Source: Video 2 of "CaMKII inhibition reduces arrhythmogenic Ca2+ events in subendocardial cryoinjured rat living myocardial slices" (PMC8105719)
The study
The authors cut 300-µm living slices from the left ventricle of male Sprague-Dawley rats, near the inner (subendocardial) or outer (subepicardial) surface. They keep them stretched and electrically paced in culture for 24 h, with or without a local cold injury, and study spontaneous calcium release and drugs that modulate calcium handling.

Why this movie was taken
It is the control, a slice without cold injury; which wall region it came from is not stated. The slice is loaded with the calcium dye Fluo-8AM (brighter when calcium rises; shown in an orange colour scale). It was paced at 4–6 Hz for 2 min with 1 µM isoproterenol, then pacing was stopped and the resting slice was filmed at 37°C through a 10× objective. BDM and blebbistatin were present to reduce movement. Single panel. Recorded at 100 frames/s, playback 24 frames/s; no clock is printed, and whether every recorded frame is kept is unknown. Scale bar 100 µm.

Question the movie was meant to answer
In an uninjured slice, does calcium signal change after fast pacing stops, and if so where, when and how far does any change spread?

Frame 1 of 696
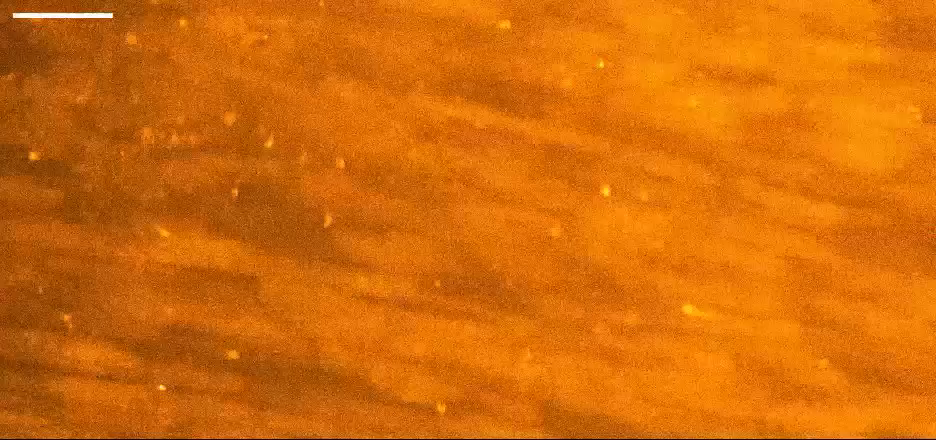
The tissue is living rat left-ventricular muscle, a sheet of rod-shaped cardiomyocytes lying side by side and joined mainly end to end by gap junctions, with their shared fibre direction showing as long, nearly parallel streaks. In a normal beat, an action potential opens L-type calcium channels, and the entering calcium triggers ryanodine receptors to release far more from the sarcoplasmic reticulum (SR). SERCA then pumps calcium back into the SR and the sodium–calcium exchanger expels the rest. Isoproterenol speeds calcium entry and SR reuptake, so fast pacing should leave the stores heavily loaded. The test is whether, once pacing stops, overloaded ryanodine receptors leak calcium as local waves within cells, or whether the exchanger's inward current turns such release into a triggered beat that sweeps the tissue.

In this first frame no cell or group of cells stands out as an obvious release site. Fluo-8 fluorescence is broad and uneven, stronger toward one side, but a single frame cannot separate calcium level from dye loading, tissue depth or focus, nor prove that the muscle is at diastolic calcium. The small compact bright spots are too small to be whole myocytes; they are probably non-myocyte cells or dye-retaining remnants of damaged cells.

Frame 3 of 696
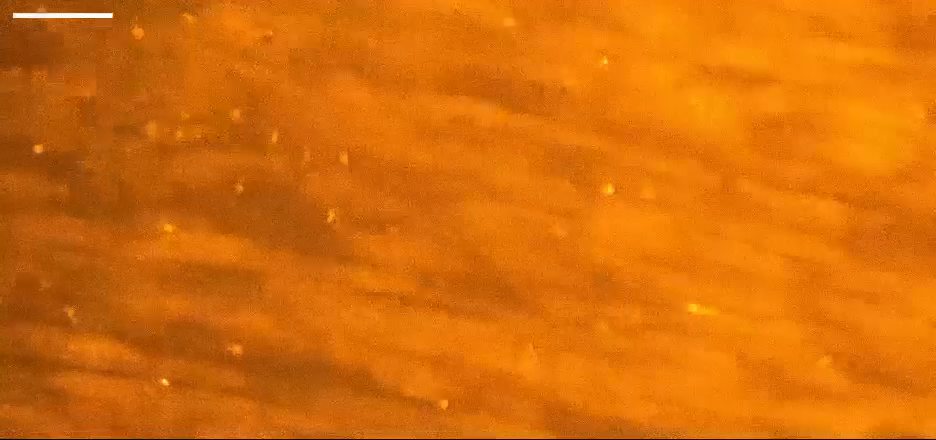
The muscle begins a beat: Fluo-8 rises by about 1% across the whole field, and the sheet starts to contract in the same two frames. A rise this broad, with no starting point and no travelling edge, fits an action potential that opens L-type calcium channels in all the myocytes nearly together, so that their ryanodine receptors release in step. A spontaneous release would start in one cell.

The compact bright cells shift along the fibres toward the brighter end, by about 5 µm at the dimmer end and 2 µm at the brighter end, with a brief swing of up to 5 µm across the fibres at the dimmer end. BDM and blebbistatin weaken crossbridges without necessarily abolishing force, so this is probably residual contraction.

The Fluo-8 change is small because much of this wide-field light comes from resting dye and out-of-focus tissue. The beat could be paced or spontaneous; one upstroke cannot tell which.

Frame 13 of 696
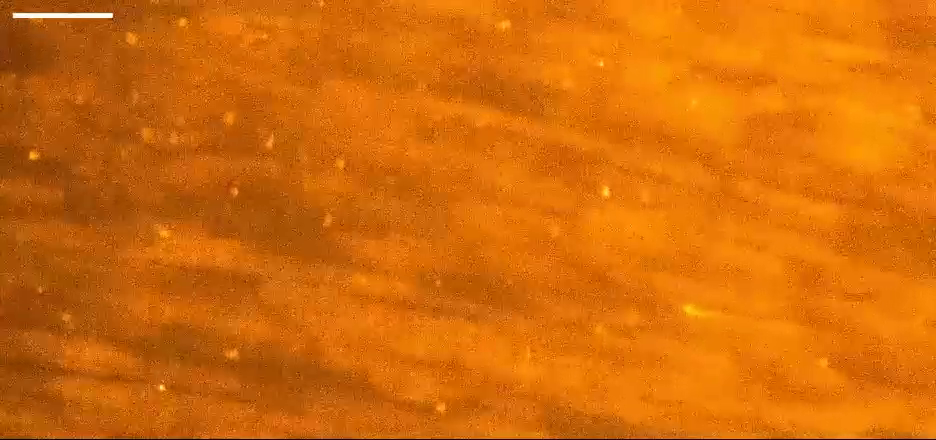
The muscle completes one calcium transient. Fluo-8 peaks at frame 5, about 2% above where it started, then falls through frame 13 as SERCA returns calcium to the SR and the exchanger expels some of it. The rise takes only a few frames and the fall about eight, the usual asymmetry of fast release and slower removal. Every part of the field brightens and dims together, so these myocytes are being driven by a common electrical signal.

The sheet contracts and relaxes with the transient. The compact cells move about 6 µm along the fibres by frame 5, farther at the dimmer end, and have nearly returned by frame 13. They also swing about 6 µm across the fibres and rebound, probably because the rest of the slice pulls unevenly on this piece.

Movement returns sooner than Fluo-8. A high-affinity calcium dye can prolong the recorded transient (PMC9880234), which may be part of the reason.

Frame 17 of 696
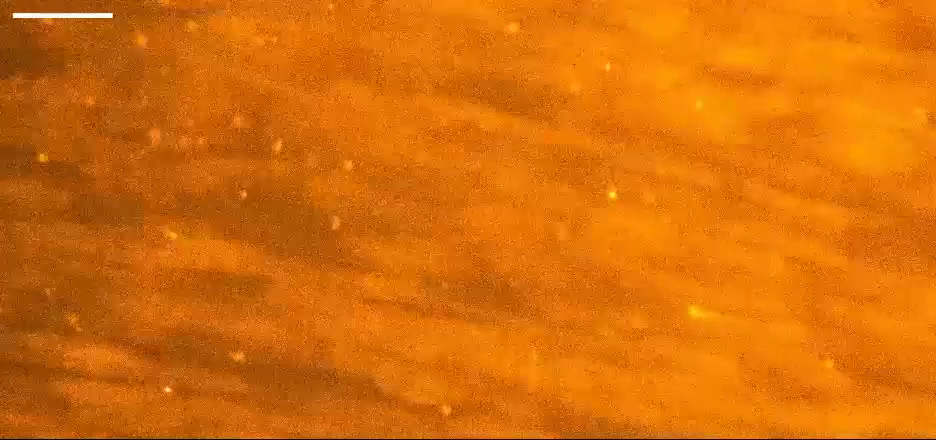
The myocytes fire a second synchronous calcium transient. Fluo-8 climbs about 2% from its trough at frame 13 to a peak at frame 17, again over the whole field with no spreading edge, and the sheet contracts with it. The compact cells move about 9 µm along the fibres at the dimmer end but 4–5 µm at the brighter end. The piece in view therefore shortens by roughly 0.7%, a small local contraction that BDM and blebbistatin have not fully blocked.

The two peaks are about 12 frames apart. If every recorded frame was kept that would be about 8 beats per second, faster than the stated 4–6 Hz pacing. If only every second frame was kept it is about 4 Hz, so the movie probably opens on paced beats, at about 20 ms per frame.

Fluo-8 had not fallen to a flat baseline before the new upstroke, so SERCA and the exchanger had not finished clearing the previous beat's calcium.

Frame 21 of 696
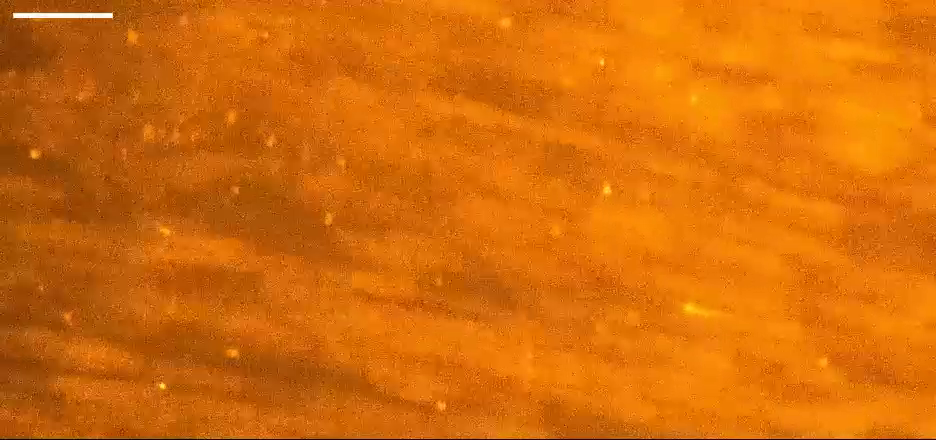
The muscle relaxes after its second beat. Fluo-8 falls by about 1.3% across the sheet as SERCA and the exchanger remove calcium from the cytosol, and the compact cells slide about 6–7 µm back toward the dimmer end along the fibres. Both falls are steepest in the first two frames. Cells at the dimmer end travel farther back than those at the brighter end, so the piece in view lengthens again by roughly 0.7%, undoing the shortening of the upstroke.

The fall in Fluo-8 along with the return makes this relaxation of these myocytes rather than tissue carried passively by flow or a moving support. Contraction elsewhere in the slice may still add to the movement.

At about 20 ms per frame, this stage lasts some 80 ms, a plausible pace for calcium removal under isoproterenol, which speeds SERCA through phospholamban phosphorylation. No single cell brightens on its own.

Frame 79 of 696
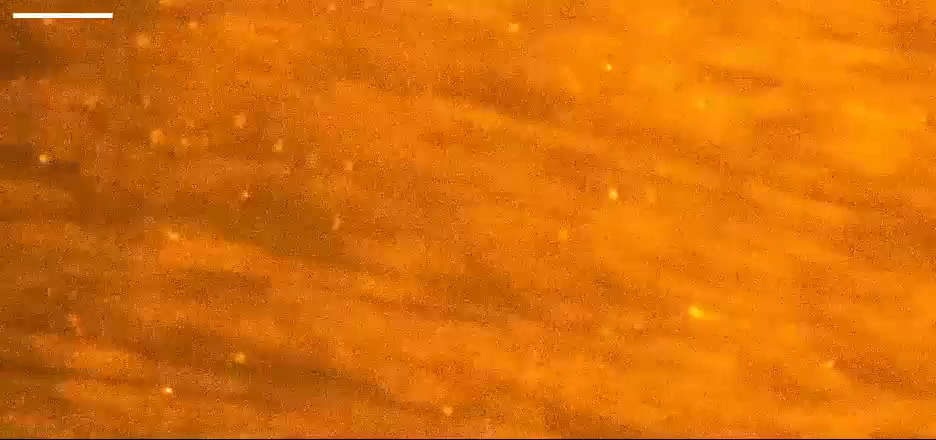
The myocytes keep beating in step, with five more whole-field Fluo-8 transients peaking near frames 29, 41, 55, 67 and 79. The spacing is steady at about 12.4 frames, which at about 20 ms per frame is 4 Hz, so an external pacemaker is almost certainly still driving the slice. Each transient has the same fast rise and slower fall, with regional timing differing by no more than about half a frame, consistent with an action potential crossing the field too quickly to resolve.

The sheet contracts with every transient, moving about 6–10 µm along the fibres on average and farther at the dimmer end, then returning to within 1–2 µm. Movement and Fluo-8 peak in nearly the same frames, which ties the pull to excitation–contraction coupling in this muscle rather than to vibration.

The troughs between beats remain above a flat resting level, and no myocyte shows a separate release between beats. Regular pacing may leave too little time for the stores to release spontaneously.

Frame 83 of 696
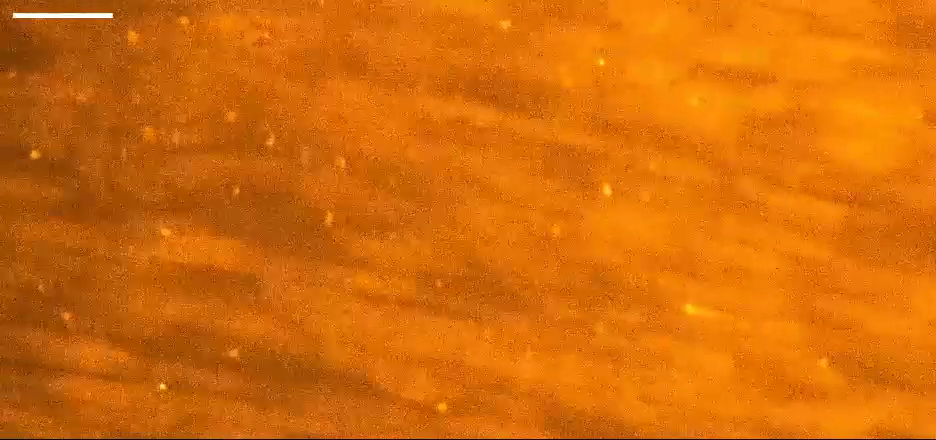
The muscle relaxes again: Fluo-8 drops by about 1.7% over the whole field and the compact cells return about 7 µm along the fibres, toward the dimmer end. Most of the movement is over in two frames, while Fluo-8 falls more gradually, so the pull fades faster than the dye signal. Weakened crossbridges and calcium binding to the dye could both contribute to that difference.

Cells at the dimmer end travel back farther than those at the brighter end, about 8–9 µm against 5–6 µm, and the two flanks also differ by 1–2 µm. Uneven attachment or sliding between fibre bundles could cause the difference across the fibres.

The fall repeats the earlier ones, as expected when each beat releases and recovers a similar amount of calcium. No cell lags behind its neighbours enough to stand out, so there is no sign yet of release escaping the paced rhythm.

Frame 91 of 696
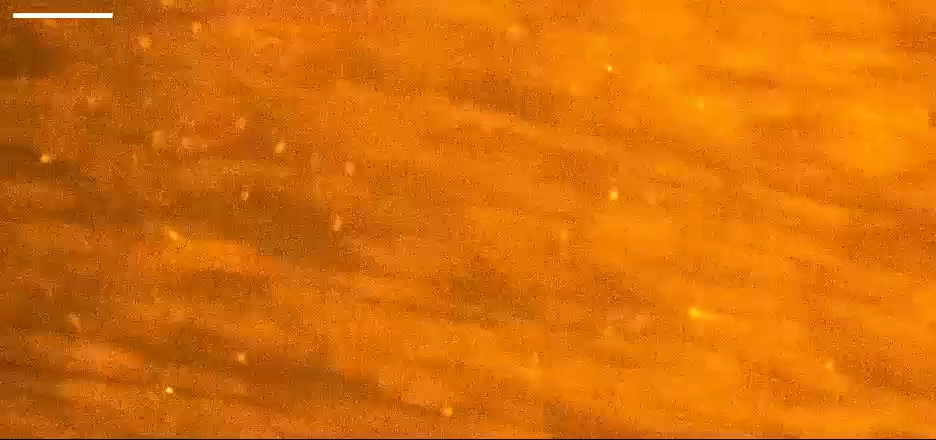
The myocytes finish removing calcium from one beat and fire the next. Fluo-8 falls until frame 89, then jumps about 2.7% across the field by frame 91, the eighth synchronous transient so far. The sheet contracts with it: the compact cells move about 9 µm along the fibres on average, roughly 10 µm at the dimmer end and 6 µm at the brighter end, so the piece in view shortens by just under 1%.

The upstroke comes 12 frames after the last one, keeping the 4 Hz rhythm if each frame is about 20 ms. Such a steady interval favours continuing pacing over spontaneous beating, which would more likely start from one place and drift in rate.

The compact cells blur slightly at the peak, as expected of tissue moving during a frame. Blur would not raise the mean Fluo-8 signal of the whole sheet, so most of the brightening is calcium.

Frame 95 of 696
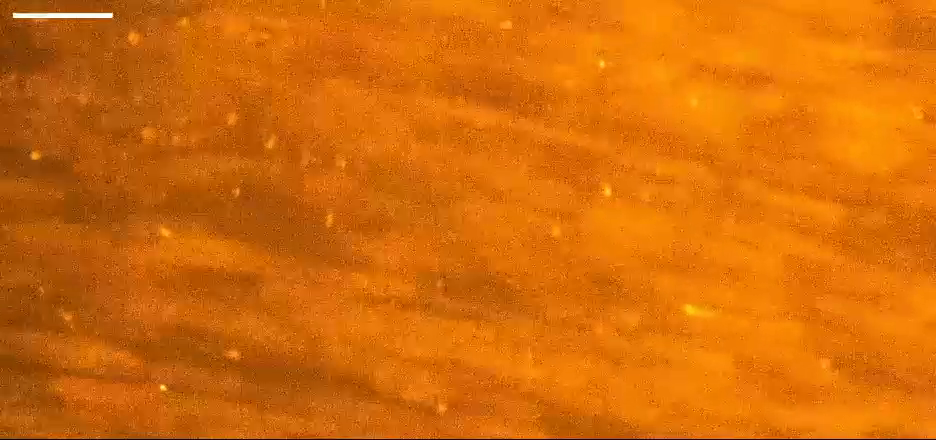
The eighth beat relaxes: Fluo-8 falls by about 2% across the sheet while the compact cells return about 8 µm toward the dimmer end. As before, the movement is mostly over within two frames and the dye signal trails it. SERCA, probably sped up by isoproterenol, clears enough calcium in about 80 ms, at 20 ms per frame, to end most of the pull.

The dimmer end again travels farther, so the fibres lengthen back by just under 1%. The same pattern in beat after beat suggests that contraction strength and the way this piece is attached to the rest of the slice stay constant.

Fluo-8 falls everywhere together. No myocyte stays bright or brightens late, so any ryanodine receptor leak between beats remains too small to resolve.

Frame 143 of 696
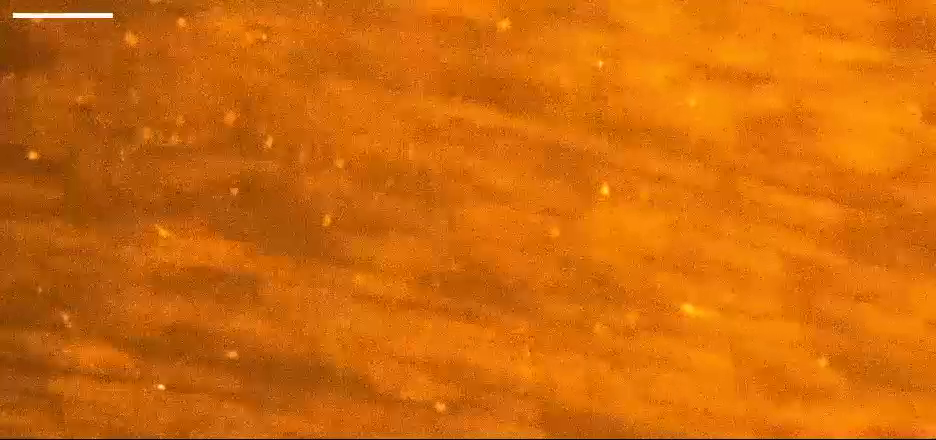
The muscle fires its last two synchronous beats and then stops. Fluo-8 peaks near frames 103 and 117, each time with a contraction of about 6–8 µm along the fibres. The next beat, due near frame 128, does not come. Pacing has probably just been switched off.

With no new calcium entry, Fluo-8 keeps falling instead of turning upward. It drops with a time constant of about 6 frames, near 0.12 s at 20 ms per frame, and settles by frame 143 about 1% below the troughs seen between beats. Calcium between paced beats was therefore held above its resting level: at 4 Hz, SERCA and the exchanger ran out of time before the next release. In isolated rat myocytes, too, faster stimulation raises diastolic calcium (PMC5556151).

The compact cells settle to within 1–2 µm and the cross-fibre swings cease with the beats, which confirms that both came from paced contraction. The stores should be well filled at this moment, but no myocyte yet releases on its own.

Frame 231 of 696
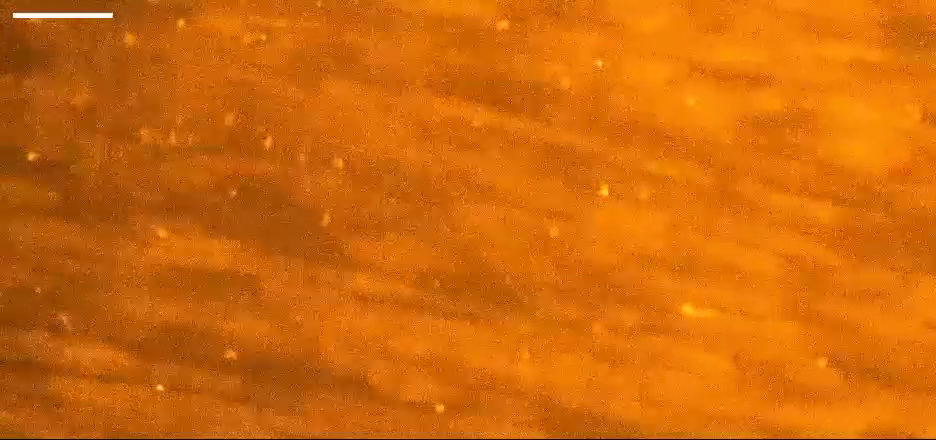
The muscle is electrically quiet, and then one myocyte releases calcium by itself. For about 90 frames after the last beat, near 1.8 s at 20 ms per frame, no cell stands out. Around frame 205 a spot of Fluo-8 appears in one fibre in the dimmer part of the field, and by frame 231 it has moved about 40 µm along the fibre toward the dimmer end, roughly 10% above that cell's resting level. It is faint in any single frame, but its steady travel separates it from flicker.

This is a calcium wave: ryanodine receptors at one site open without an action potential, and the calcium they release diffuses to the next cluster and opens it. It advances about 2 µm per frame, or 100 µm/s at 20 ms per frame, close to the 118 µm/s reported in myocytes of perfused rat hearts (PMC9842683).

The neighbours stay dark and the sheet does not move, so the wave stays within its cell and triggers no beat. The delay probably reflects SR loading and receptor recovery after the last release.

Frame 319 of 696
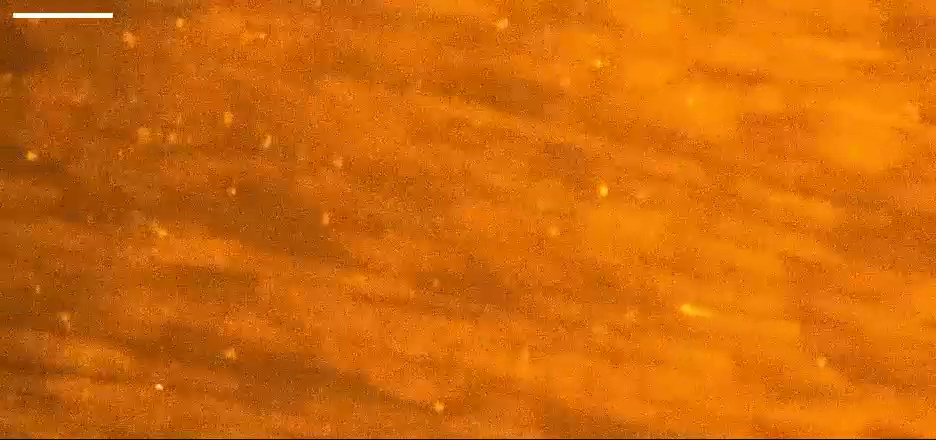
More myocytes now release spontaneously, each on its own schedule. The first wave reaches the end of its cell near frame 249, and about seven new fronts start by frame 319, mainly in the dimmer half and the middle of the field. Each is a short bright band running along one fibre at about 2–3 µm per frame, so release spreads from one ryanodine receptor cluster to the next inside a cell while the cells beside it stay dim.

The clearest case is the dim myocyte at the dimmer end, about 100–120 µm long. Waves start near both of its ends around frames 241–247, run toward each other, meet near the middle at about frame 273 and vanish there. That is what refractoriness predicts: behind each front the SR is depleted and the receptors have not recovered, so neither wave can pass through the other's wake.

A cell in line with it begins its own wave at frame 271, running away from it. Calcium or current through gap junctions could have helped, but two independent waves are equally possible. No beat follows.

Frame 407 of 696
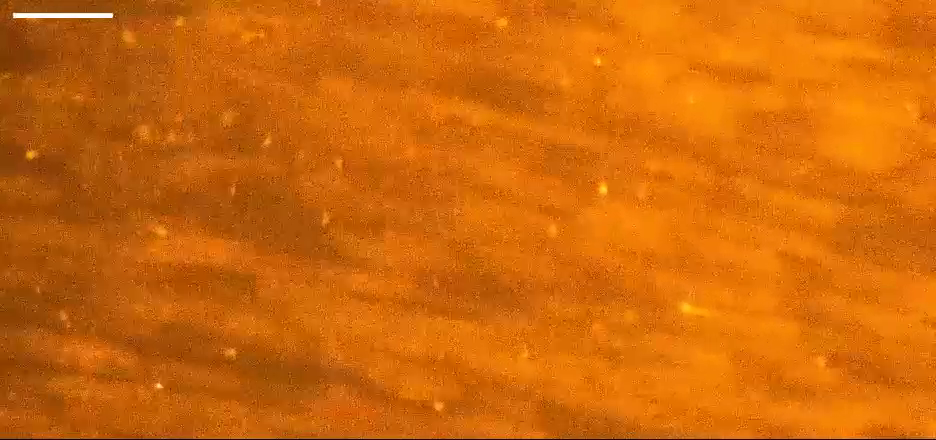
Spontaneous release becomes widespread but stays uncoordinated. About ten more fronts start between frames 319 and 407, and as many as six or seven are in progress at once, in scattered myocytes of the dimmer half and middle of the field. Few appear among the brightest fibres, where haze from deeper tissue may hide them.

The strongest wave begins at one site and spreads both ways along its fibre, lifting Fluo-8 by about 20%, with fronts still running at about frame 360. Together the two arms cover about 160 µm, longer than many rat myocytes, so it may have crossed an end-to-end junction. In another fibre, a long front is met by a short one from the opposite end near frame 347, and both end.

Despite so much release, the whole-field signal shows no synchronous step and the sheet does not contract. In coupled tissue, the exchanger current of one releasing cell drains into its neighbours, and a ventricular myocyte contacts about 11 others on average, so enough adjacent cells must release together to trigger a beat (PMC6062622). Here they do not.

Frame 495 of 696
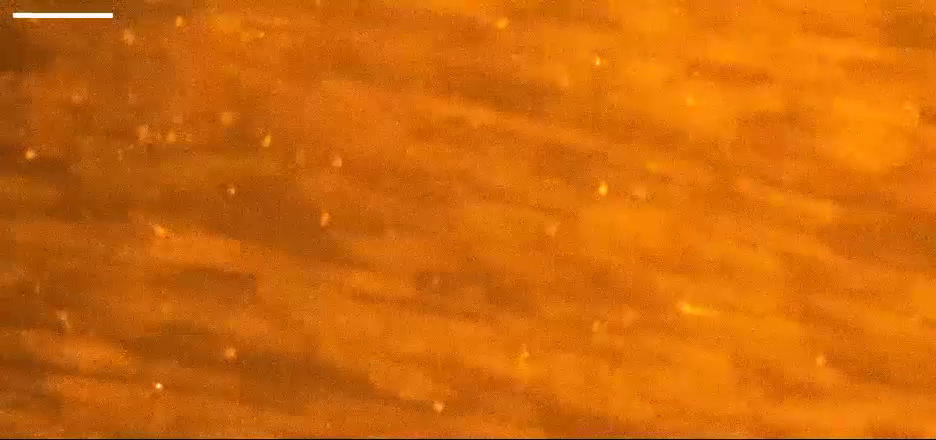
Individual myocytes keep releasing calcium out of step with one another. One wave crosses about 115 µm of a fibre toward the dimmer end, finishing near frame 447, and about six new fronts start afterwards, the last by frame 483. They move at about 2–3 µm per frame, and fronts run both toward and away from the dimmer end, so no common source or spreading excitation sets their direction. Each cell's own most sensitive release site probably does.

The dim myocyte in which two waves met earlier shows no new bright wave here, although weaker fronts pass along fibres close to it. A long silence after a full release fits an SR that must refill, and receptors that must regain their sensitivity, before release can spread again. In other preparations, waves start when SR calcium reaches a threshold (PMC8409902).

Fluo-8 over the whole sheet shows no beat, and the compact cells only creep by about 1 µm. The waves are becoming less crowded, so many loaded cells have perhaps already discharged.

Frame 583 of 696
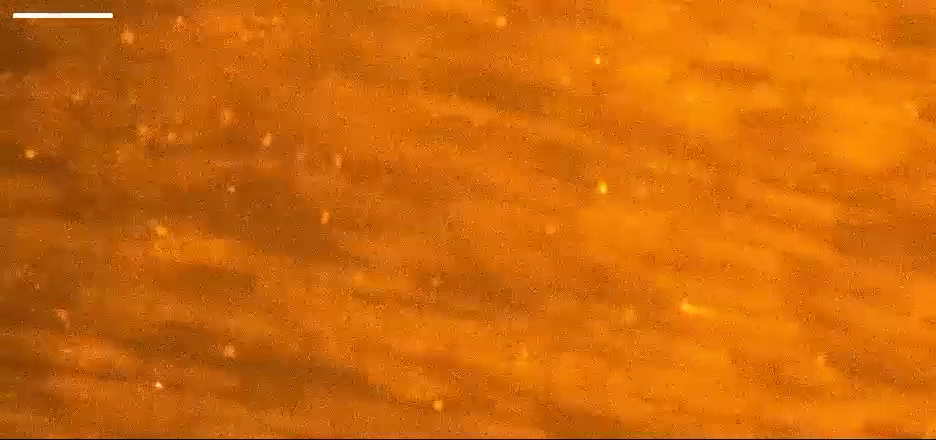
Spontaneous release dies down and then returns in cells that have already fired. The two fronts running at frame 495 end by about frame 517, one further wave crosses a fibre in the middle of the field at frames 519–543, and for roughly 25 frames, near 0.5 s at 20 ms per frame, no clear front is running anywhere.

From frame 573 three myocytes start again. All three released earlier, and each new wave starts near the same place in its cell and runs the same way as before. The same points of the cells are reached about 300–360 frames apart, or 6–7 s at 20 ms per frame. This is the pattern expected when a wave empties the SR and SERCA slowly refills it until the most sensitive receptor cluster fires again. That cluster would set both the site and the direction.

Neighbouring cells still do not join in, and neither the whole-field signal nor the sheet shows a beat. No cold injury is present here, so intact muscle can generate such waves, although cells damaged by cutting may contribute.

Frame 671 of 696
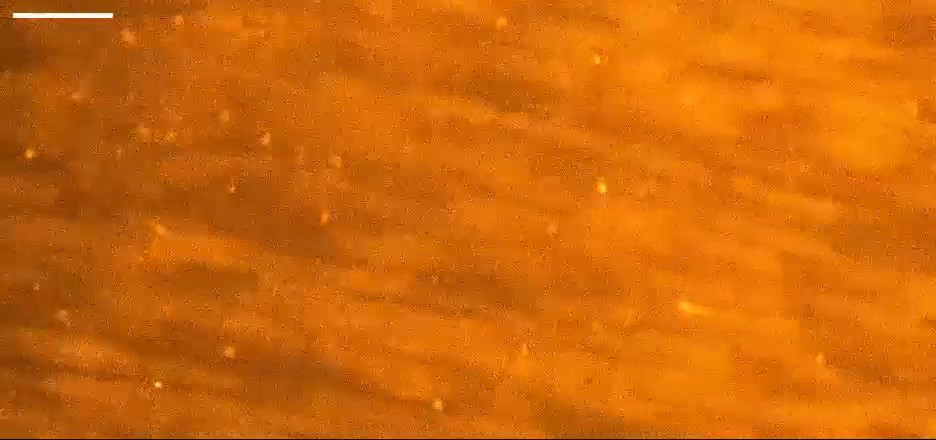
A second round of waves runs through cells that fired earlier, joined by a few others. The brightest fibre repeats its performance: from about frame 631 release begins at almost the same site as before and spreads both ways, again about 20% above rest and about 310 frames after the first time, near 6 s at 20 ms per frame. A thin fibre in the middle of the field also repeats along the same path.

The dim myocyte fires differently. A wave starts at its end nearer the dimmer side at frame 595 and fades partway along, and a separate one starts at the opposite end only near frame 663. Its two ends, nearly simultaneous the first time, have drifted apart, so each site seems to keep its own recovery clock.

About six fronts start in this interval, but no more than four or so run at once. Neighbours remain unsynchronised, the sheet does not contract and no whole-field rise appears. Each cell probably needs seconds to reload between releases, which leaves little chance of many adjacent cells firing together.

